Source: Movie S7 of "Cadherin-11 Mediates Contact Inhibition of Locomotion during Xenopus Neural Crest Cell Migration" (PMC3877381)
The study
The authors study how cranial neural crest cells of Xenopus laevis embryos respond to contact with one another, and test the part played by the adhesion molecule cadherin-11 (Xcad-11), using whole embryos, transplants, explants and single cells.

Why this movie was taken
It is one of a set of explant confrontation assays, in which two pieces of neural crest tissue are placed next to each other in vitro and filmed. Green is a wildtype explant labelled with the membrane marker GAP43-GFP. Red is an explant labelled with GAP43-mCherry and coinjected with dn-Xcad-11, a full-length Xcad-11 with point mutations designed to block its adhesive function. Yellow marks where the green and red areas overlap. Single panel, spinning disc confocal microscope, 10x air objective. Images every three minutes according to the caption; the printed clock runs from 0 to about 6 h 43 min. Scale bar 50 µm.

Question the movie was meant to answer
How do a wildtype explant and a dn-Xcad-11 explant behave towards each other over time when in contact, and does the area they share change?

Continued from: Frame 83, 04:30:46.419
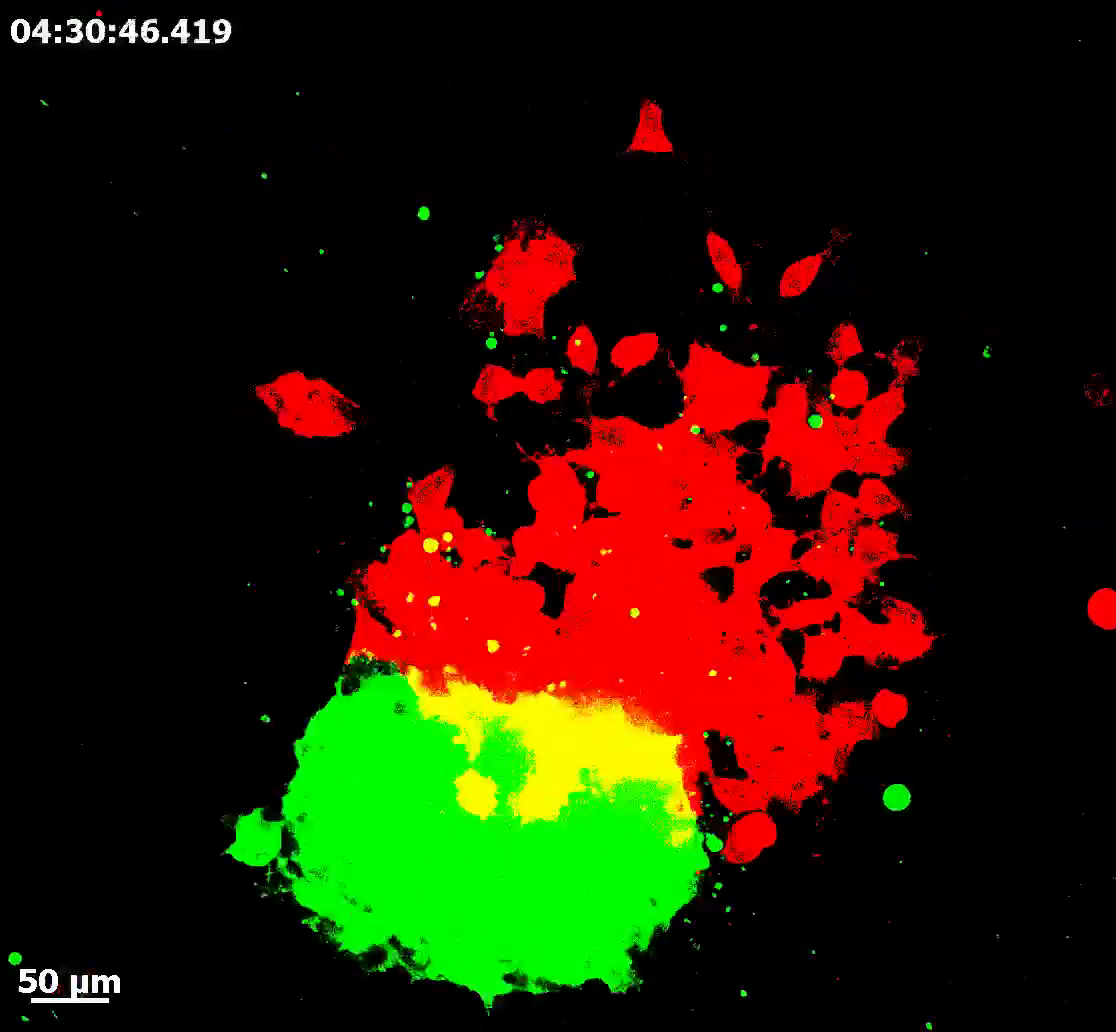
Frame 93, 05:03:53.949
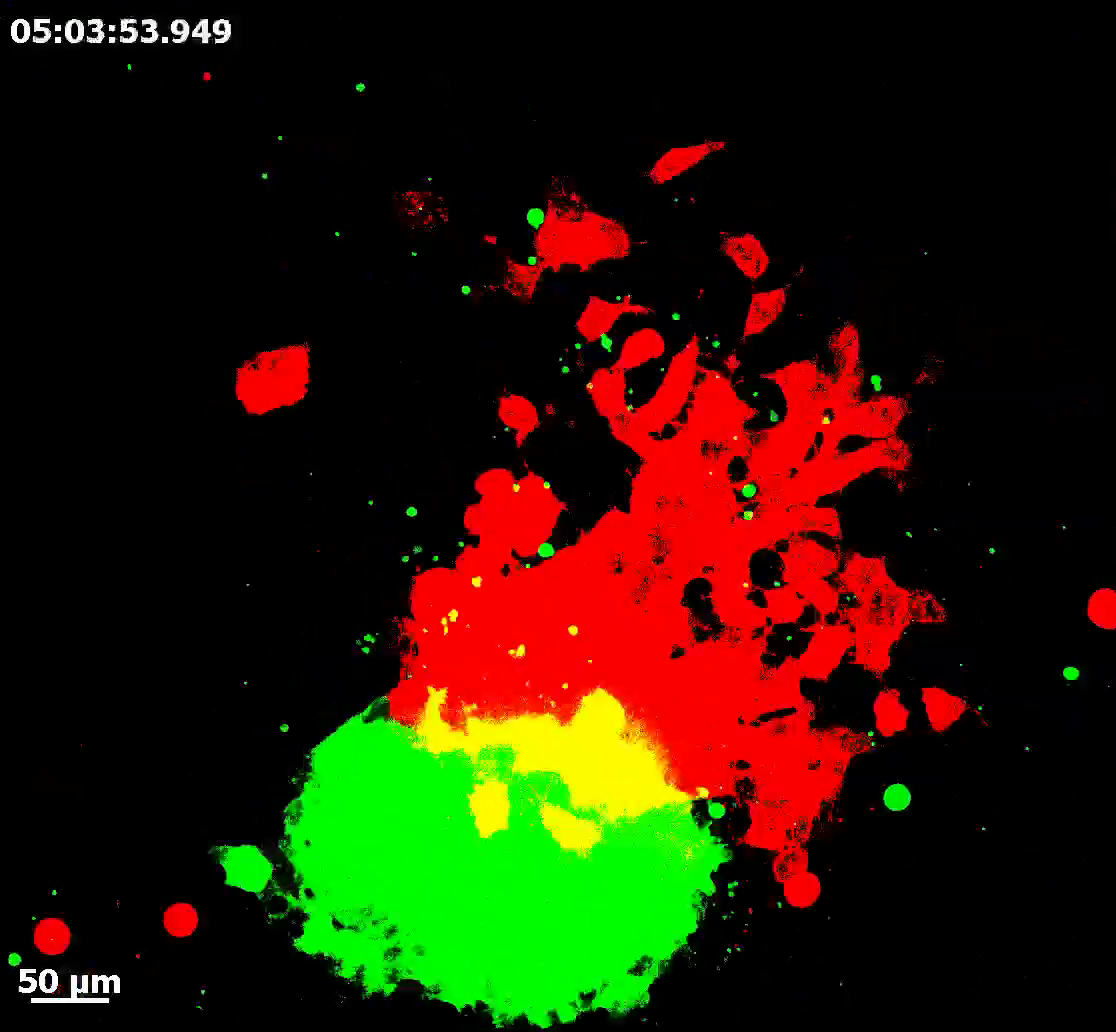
The wildtype cells continue backing away, more slowly, while the dn-Xcad-11 cells follow, so the shared zone is moving rather than growing. Wildtype cells withdrew most of their contact edge by only about 5–15 µm, and by up to about 30 µm at the far corner, though one lobe held its ground. Their opposite free edge advanced about 10–20 µm in most places. One wildtype cell or small cluster there stands slightly apart but stays loosely tethered, so that explant is not wholly coherent.

Mutant cells advanced their inner front by roughly 15–20 µm beside that retreat. Their broad finger repeatedly opened and rejoined, and its tip is now an almost or fully detached island, near an older island that has crept only about 10–15 µm. Deep entry therefore seems to happen in short bursts, probably as single cells or small clusters.

Two outer mutant cells touched by 4:37 and parted by 4:54. This would fit some remaining contact inhibition between mutants, but they stayed close, and another outlying cell turned back about 30 µm toward the group, so random motility could explain both.

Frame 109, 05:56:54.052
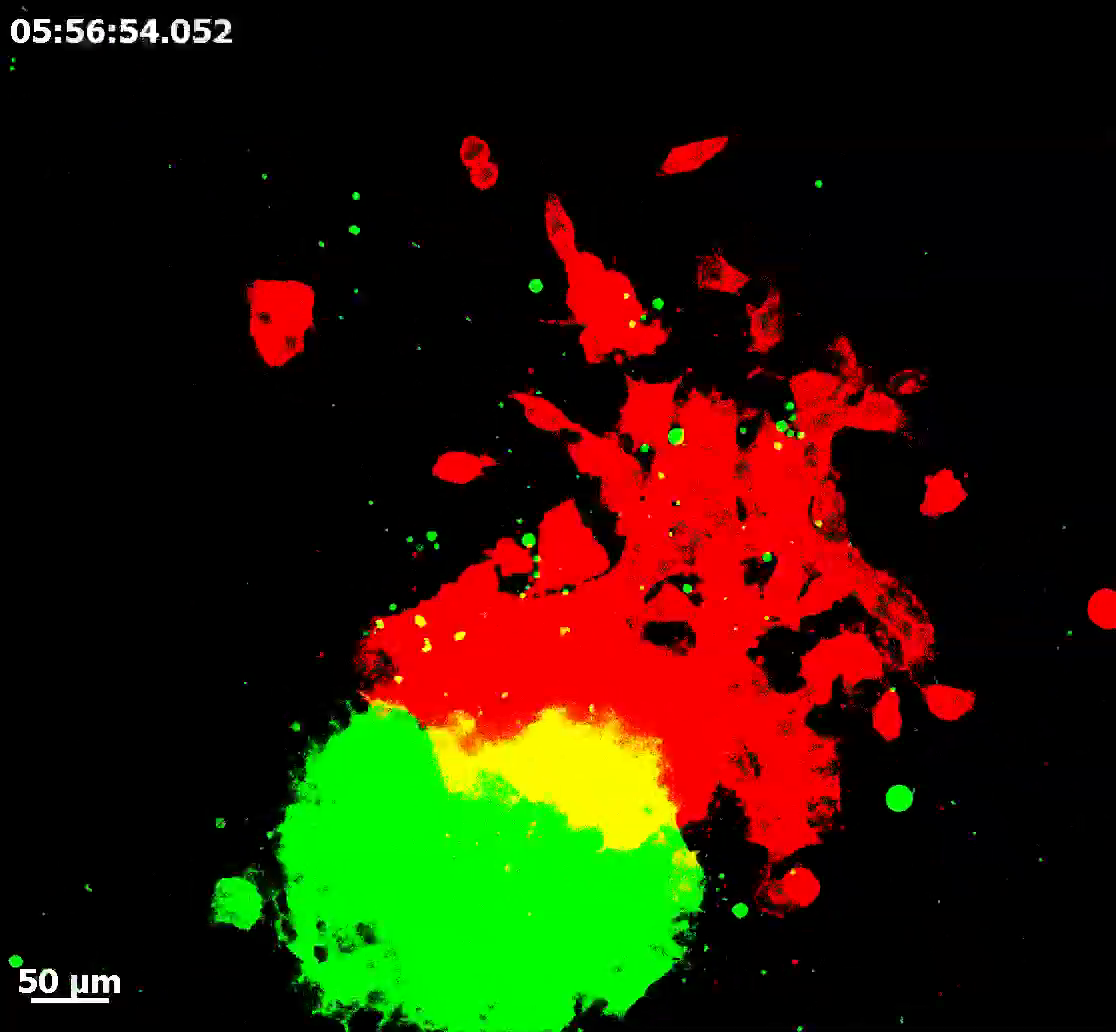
The dn-Xcad-11 cells have consolidated their foothold rather than gone deeper. The older island rejoined the main front by about 5:10; the newer one joined, separated again around 5:20 and rejoined by about 5:24. The gaps between filled by 5:40; one finger then drew back, leaving a compact band, about 65 µm at its deepest, of roughly unchanged area. Isolation of invading cells is therefore reversible.

Wildtype cells withdrew most of their contact edge by less than 10 µm, and by up to about 15–25 µm locally. At the far corner, which moved back about 10 µm, a gap widened because the neighbouring mutant lobe did not follow, so pursuit is uneven and wildtype retreat need not be caused by mutant pushing. The wildtype explant now leaves the field, hiding its free-edge advance; its loosely attached outer cell stays nearby.

Outside the contact, some mutants scatter while others regroup and close clefts. One outlying spread cell rounded up by 5:40 and became two small, touching round cells by 5:57, probably a division, though fragmentation during death is possible.

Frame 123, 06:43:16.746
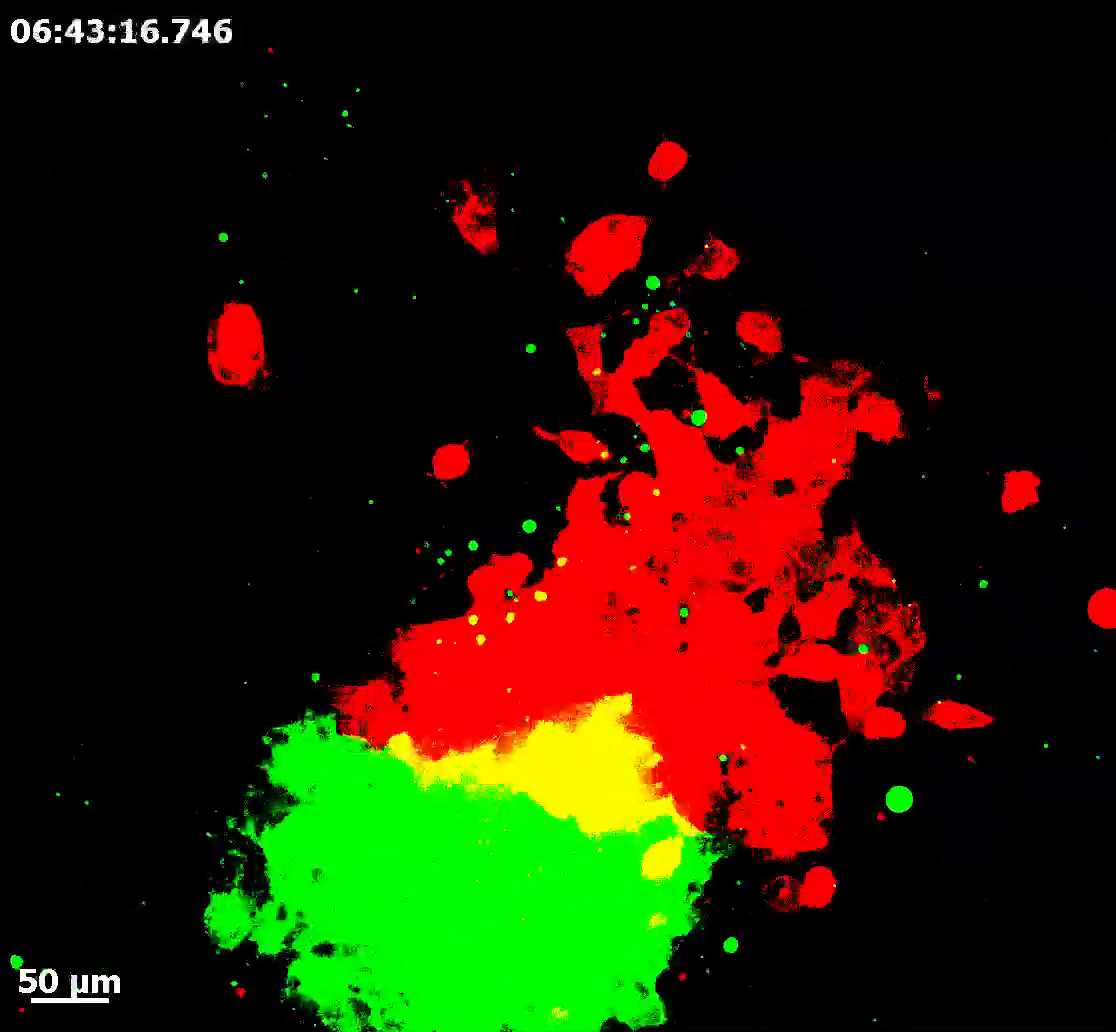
The dn-Xcad-11 cells end the movie still overlapping the wildtype explant, with another small group breaking in. From about 6:13 they extended a finger at the far corner, and by 6:43 its tip had pinched off as a roughly 25 µm island. They also largely filled the gap there, so their failure to follow was temporary. Elsewhere their inner front barely advanced.

Wildtype cells shifted their opposite corner about 40 µm sideways and withdrew the nearby contact edge by about 20 µm, yet pushed a pointed lobe a similar distance into the mutants after 6:26. Their retreat is therefore a bias, not absolute. Overall, the shared area remains about 45% larger than at the start but about a fifth below its early peak, and has been nearly steady since about 4:00. That persistence would fit weakened contact inhibition in mutants, although layering remains unresolved.

Outside the contact, a mutant cluster split into single cells, some of which relinked into branches. The suspected daughter pair lost its rounded shape by about 6:03 and almost vanished by 6:10, but patchy signal returned there from 6:20, and a thinly spread cell lies there at the end. The parent cell was similarly faint when spread, so flattening after division is plausible; a neighbouring cell moved into the same place, so death cannot be excluded.

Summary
Cranial neural crest cells migrate collectively, balancing cadherin adhesion against contact inhibition of locomotion, which in other work makes colliding cells collapse protrusions and turn away and keeps touching explants from mixing (PMC4552721). Here wildtype and dn-Xcad-11 groups began already overlapping, up to about 40 µm deep. By 1:20–1:30 dn-Xcad-11 cells had deepened the overlap to about 90–100 µm in places and nearly doubled its area. From about 2:10 the wildtype cells mostly withdrew their contact edge while advancing on their free side, and the mutants usually followed, carrying the contact zone well over 100 µm toward the wildtype side by 6:43. Overlap area shrank between about 3:24 and 3:57 as wildtype cells withdrew faster than mutants followed, then stayed nearly constant, even when mutant fingers went deep again at 4:30. Mutant cells or small clusters broke into the wildtype explant around 2:41, 4:30–5:03 and 6:43; the earlier ones rejoined the front by about 5:24. Mutants also scattered outward, with frequent regrouping, while wildtype cells stayed largely coherent. Weakened contact inhibition toward wildtype cells would explain the mutants' persistence, but the wildtype retreat has other possible causes.

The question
The movie answers this partly. The dn-Xcad-11 cells enter and stay within wildtype territory, whereas the wildtype cells tend to retreat, although they pushed lobes into the mutants early and again after 6:26. The shared area grows from about 6,000 to 11,000 µm² by about 1:20, holds until about 3:24, falls to about 9,000 µm² by 3:57 and stays there. So overlap persists rather than expanding steadily. In the study's wildtype pair the overlap is much smaller, rising from about 1,000 to 3,500 µm² over five hours, or 4% to 11% of the green-labelled explant, against a peak near 25% here. Yet its net gain over five hours is similar; what differs here is the large overlap from the first frame and the fast early rise. The flat signal cannot separate intermingling from layering, and without repeat explants the behaviour cannot be firmly assigned to lost cadherin-11 adhesion.

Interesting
1. The wildtype group retreats while the mutants follow, resembling the chase-and-run described between neural crest and placodes, where attraction to Sdf1 combines with contact repulsion (PMC7012813). In the wildtype pair neither group backed away: their centres stayed about 140 µm apart, whereas here they separated from about 147 to at least 195 µm. Asymmetric contact inhibition is one reading, with low to moderate confidence; wildtype spreading, whole-explant drift or mutant attraction, perhaps through C3a (PMC3272547), are alternatives. Rac and RhoA biosensors at the contact, and pairs with a C3a receptor block in the mutants, would help separate them.

2. An invading mutant island travelled about 65 µm before 3:07, then stalled. Surrounding wildtype contacts may remove its free edge, or it may have changed layer. Confidence is low. Confocal z-stacks with sparse nuclear labelling would show its depth, cell number and neighbours.

3. Mutant cells scatter at their free edge but close clefts behind the contact, making a compact front by 6:43, whereas both groups of the wildtype pair stay almost whole for five hours. Scattering need not mean only weak adhesion: neural crest explants disperse through contact inhibition (PMC4552721), so mutants may still repel one another while failing to stop at wildtype cells. Position, remaining N-cadherin or crowding could also set cohesion. The pattern is clear, but the cause is uncertain. N-cadherin imaging, graded knockdown, and a dn-Xcad-11 explant cultured alone would test whether wildtype contact is needed.

